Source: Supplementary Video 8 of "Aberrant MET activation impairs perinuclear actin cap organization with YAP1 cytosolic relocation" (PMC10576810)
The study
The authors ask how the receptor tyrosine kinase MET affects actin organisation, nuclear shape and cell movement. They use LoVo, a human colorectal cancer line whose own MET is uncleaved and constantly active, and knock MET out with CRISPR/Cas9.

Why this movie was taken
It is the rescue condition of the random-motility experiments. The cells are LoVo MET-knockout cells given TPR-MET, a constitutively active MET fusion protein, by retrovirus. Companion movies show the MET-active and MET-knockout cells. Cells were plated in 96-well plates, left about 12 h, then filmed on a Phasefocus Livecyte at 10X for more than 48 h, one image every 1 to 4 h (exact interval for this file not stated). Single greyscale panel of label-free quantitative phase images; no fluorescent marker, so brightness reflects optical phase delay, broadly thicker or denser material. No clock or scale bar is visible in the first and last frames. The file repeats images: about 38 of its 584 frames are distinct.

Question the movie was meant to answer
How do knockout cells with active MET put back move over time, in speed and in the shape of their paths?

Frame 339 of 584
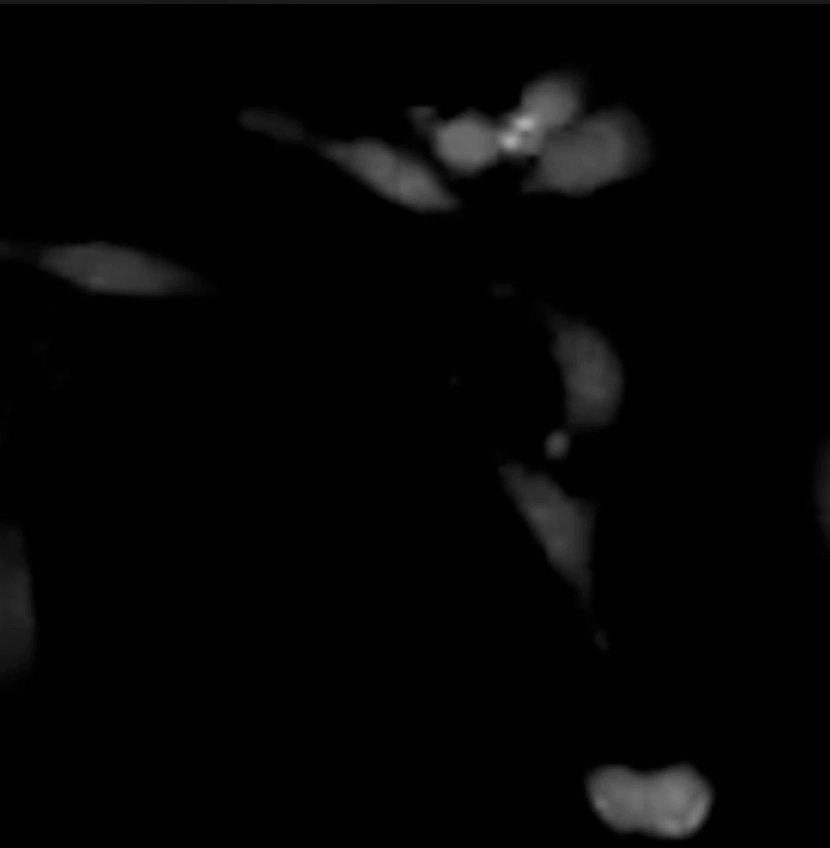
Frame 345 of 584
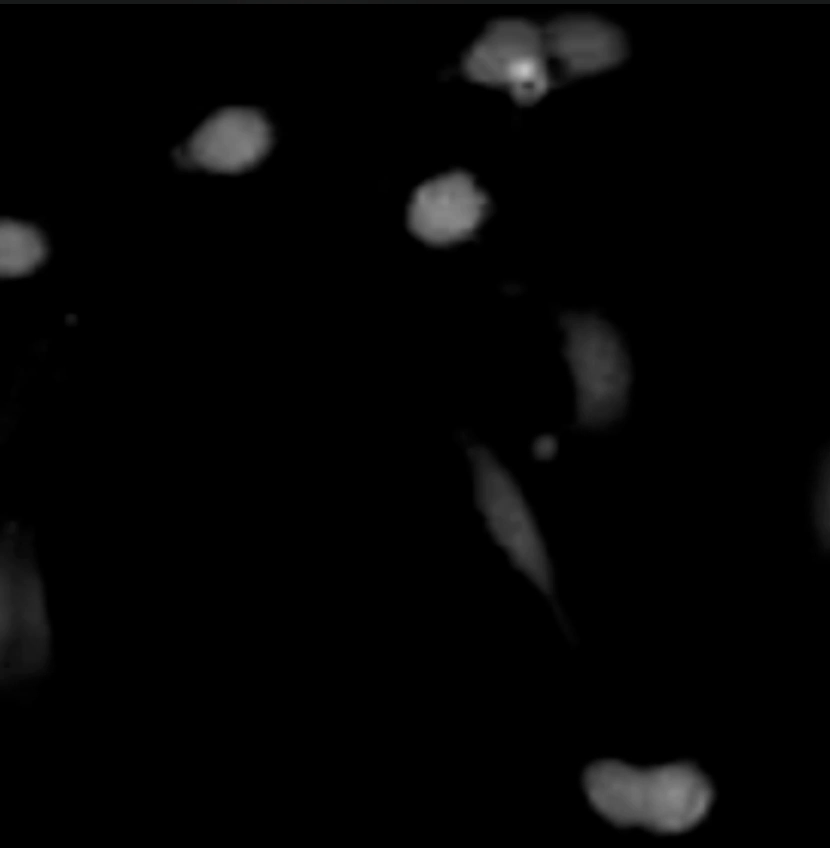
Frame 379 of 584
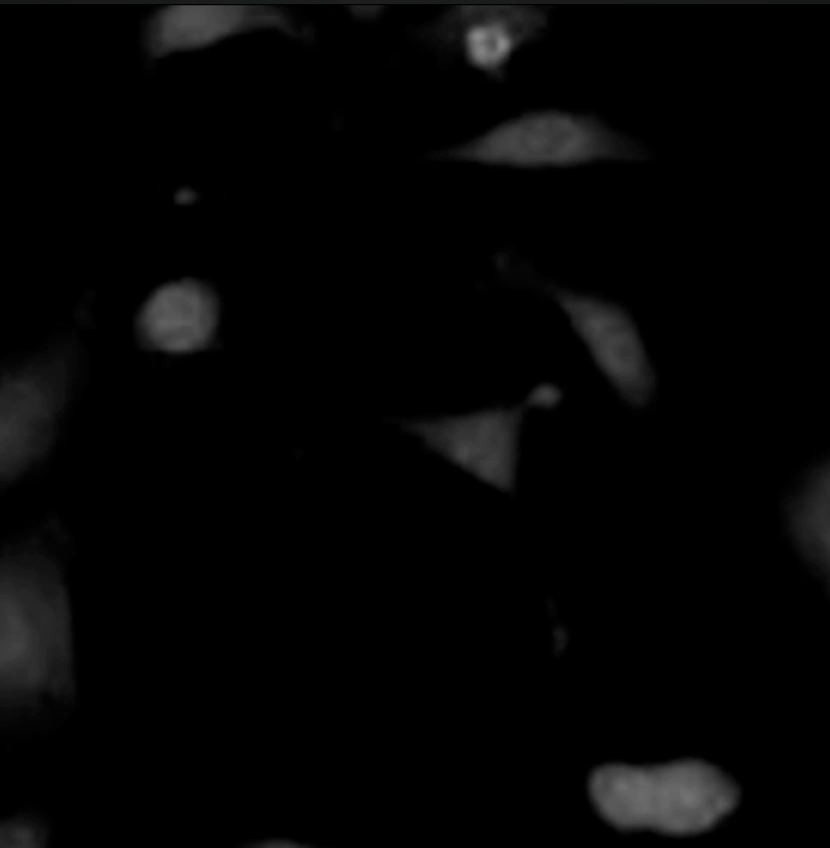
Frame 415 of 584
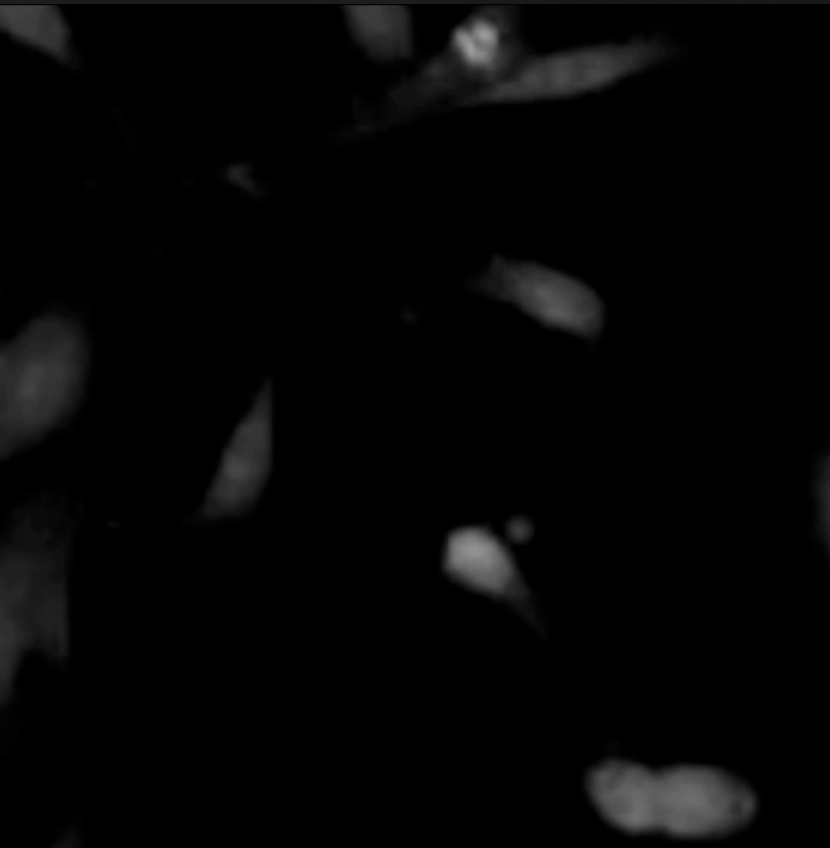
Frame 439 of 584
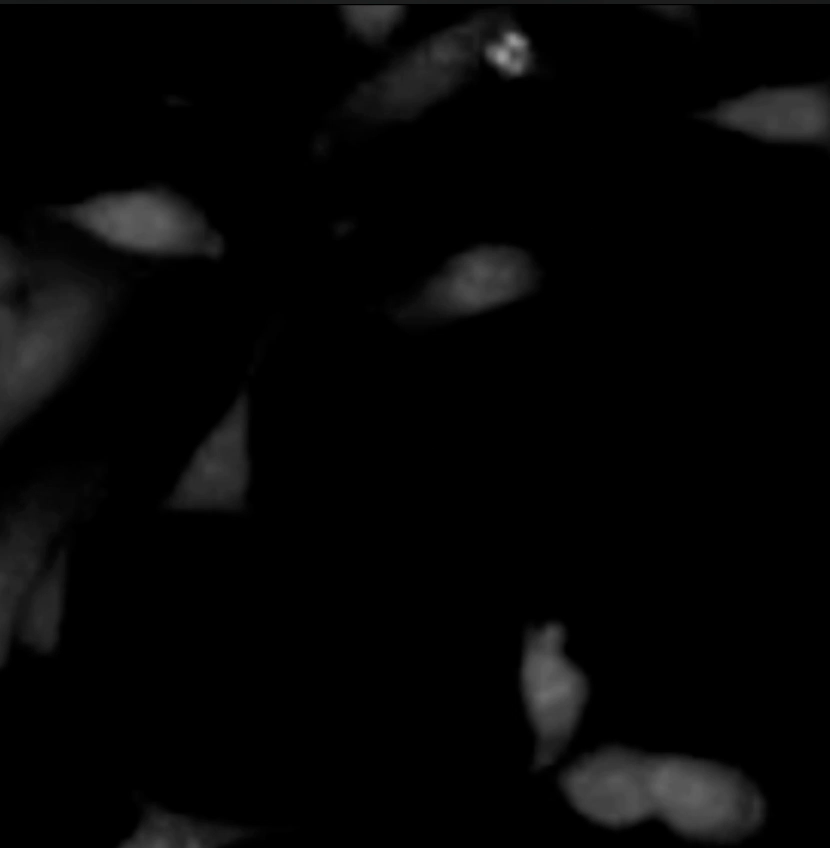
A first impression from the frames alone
Cells send new processes back to remnants left at their own earlier tips, and one then pulls its body there. Seen: the lower central cell has a long tail at 345. It jumps sideways by 358, and a small remnant stays near the old tail tip from 365 to about 403. At 411 its new long process ends at about that same place, and by 415 the body has been hauled toward it. The crescent-shaped sister does something similar: a faint dot sits beyond its upper end at about 339-365, and at 373-388 a process fills in and ends there. The notes treat these as new fronts chosen by competition, and do not link them to the remnants. Established: retraction fibres and migrasomes can stay on the substrate and hold integrins and matrix, and cells can respond to tracks they have laid. Inference: the cells may use anchored remnants as memory sites, which would explain paths that backtrack and wander locally although protrusions are long. The simpler version is that a strand too thin to register never broke and later refilled with cytoplasm; that would still mean long-lived anchors steer later travel.

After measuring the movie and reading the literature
Specks near old cell tips get reached again
In one film of moving cancer cells, 40 of 49 small specks lying off the cells were reached again by some cell within six images, about twice as often as bare ground that cells had left; in the cell studied most closely the speck was probably the end of a tail too thin to see that never broke.

Two tests the memory idea needs cannot be run on these files: cutting the strand, and comparing MET states. A third came out against a general tether: across the film, specks moved toward the nearest cell in 21 of 39 steps and gained signal in 23 of 39, near chance.

Migrating cells often leave their tails stuck to the dish. The first reader saw two cells put out processes toward specks near their own earlier tips and proposed that remnants act as memory sites.

The two events are real. The lower cell's tail ended at (575,649). After the body jumped away a speck lay there, persisted for six images, and a beaded process then ended close to it and the body followed. The upper cell refilled a process onto a bead never more than about 50 px away. Film-wide, 40 of 49 specks were reached by some cell within six images, against 42-43% for vacated ground at similar distance, and this held across cut-offs, horizons and radii. Fewer than half (24 of 52) lay on recently occupied ground, and the linked cell was the original neighbour in only 23 of 42 returns. So the association is with places, not shown to be with a cell's own remnant, and it comes from one field with interdependent events.

For the focal lower cell I favour the reader's simpler version, an unbroken strand. Background is clipped to zero and one process can contain blank stretches. The speck jumped about 58 px toward the cell before the body came, far beyond jitter, and gained signal early. Against this, its signal later halved once, it pointed 49 degrees off once, and no strand is visible.

The unclipped MET-knockout film gives a control in one cell: a tail tip stays put while its strand fades from about 26 grey to 6-8, near a background of 4, then refills to 25. Clipped, this would read as detachment and return. There the body did not go back.

The paper reports meandering and low confinement and explains them by lost actin-cap polarity; Supp. Figs 4 and 5 show no tails or specks being reused. The nearest paper opened is PMC8257581, footprints that draw cells back; daughters respreading along retraction fibres (PMC7614879) and membrane tracks read by other cells (PMC10431708) are close. What remains new is an interphase instance with a count. A membrane dye filmed every few minutes, with laser cutting, would decide it.

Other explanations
A. Detached, anchored remnant recognised on re-contact (memory site): about 20% for the lower cell; open for the other objects. For: excess return over vacated ground; film-wide objects do not drift toward cells. Against: the lower object moves about 58 px toward the cell before contact; in 19 of 42 returns the linked cell differs from the nearest one, so 'own' memory is not shown.
B. Coincidence of wandering or an elongated axis: about 10% for the focal cell. As a general account disfavoured by three controls, with one field only.
C. Drifting debris: about 5%. One static corner object acts as debris and is never hit.
D. Beads at the front of a process already growing: explains some fast hits; excluding next-image hits leaves 24/33 vs 31%.
E. Frame jitter or repeated frames: excluded for the focal move.
F. Deposited matrix rather than membrane: not testable here.

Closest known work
Nearest, opened: PMC8257581, cells leave long-lived footprints and return to visited ground. Same: past path steers later path. Differs: surface footprint, tested with conditioned substrates, not discrete tail ends.
Opened: PMC7614879, unbroken retraction fibres are a memory of shape and daughters respread along them. Same: fibre refilling. Differs: mitotic exit, not interphase.
Opened: PMC10431708, fibroblasts leave anchored membrane tracks that cancer cells follow. Differs: another cell type reads them.
Abstracts only: PMC5674152, PMC9950420, swellings on retraction fibres that later detach as migrasomes.
Left as new: only the instance, interphase return to visible specks in LoVo TPR-MET cells, with a count in one film.

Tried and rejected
Film-wide tether test: motion toward the nearest cell 21/39, signal gain 23/39, orientation 15/29; withdrew the claim that most specks are tethered. Same-cell return: 23/42 with crude linking, so 'own' is not claimed beyond the focal cells. Faint strand search: zero grey, uninformative because clipped. Frame drift: rejected for the focal move. Coincidence by axis or backtracking: insufficient. Comparison by MET state: cannot be run on these files. Video 7 frame 72 ridge trace left the strand and was not used. Searches for interphase reuse of retraction fibres found no direct match.

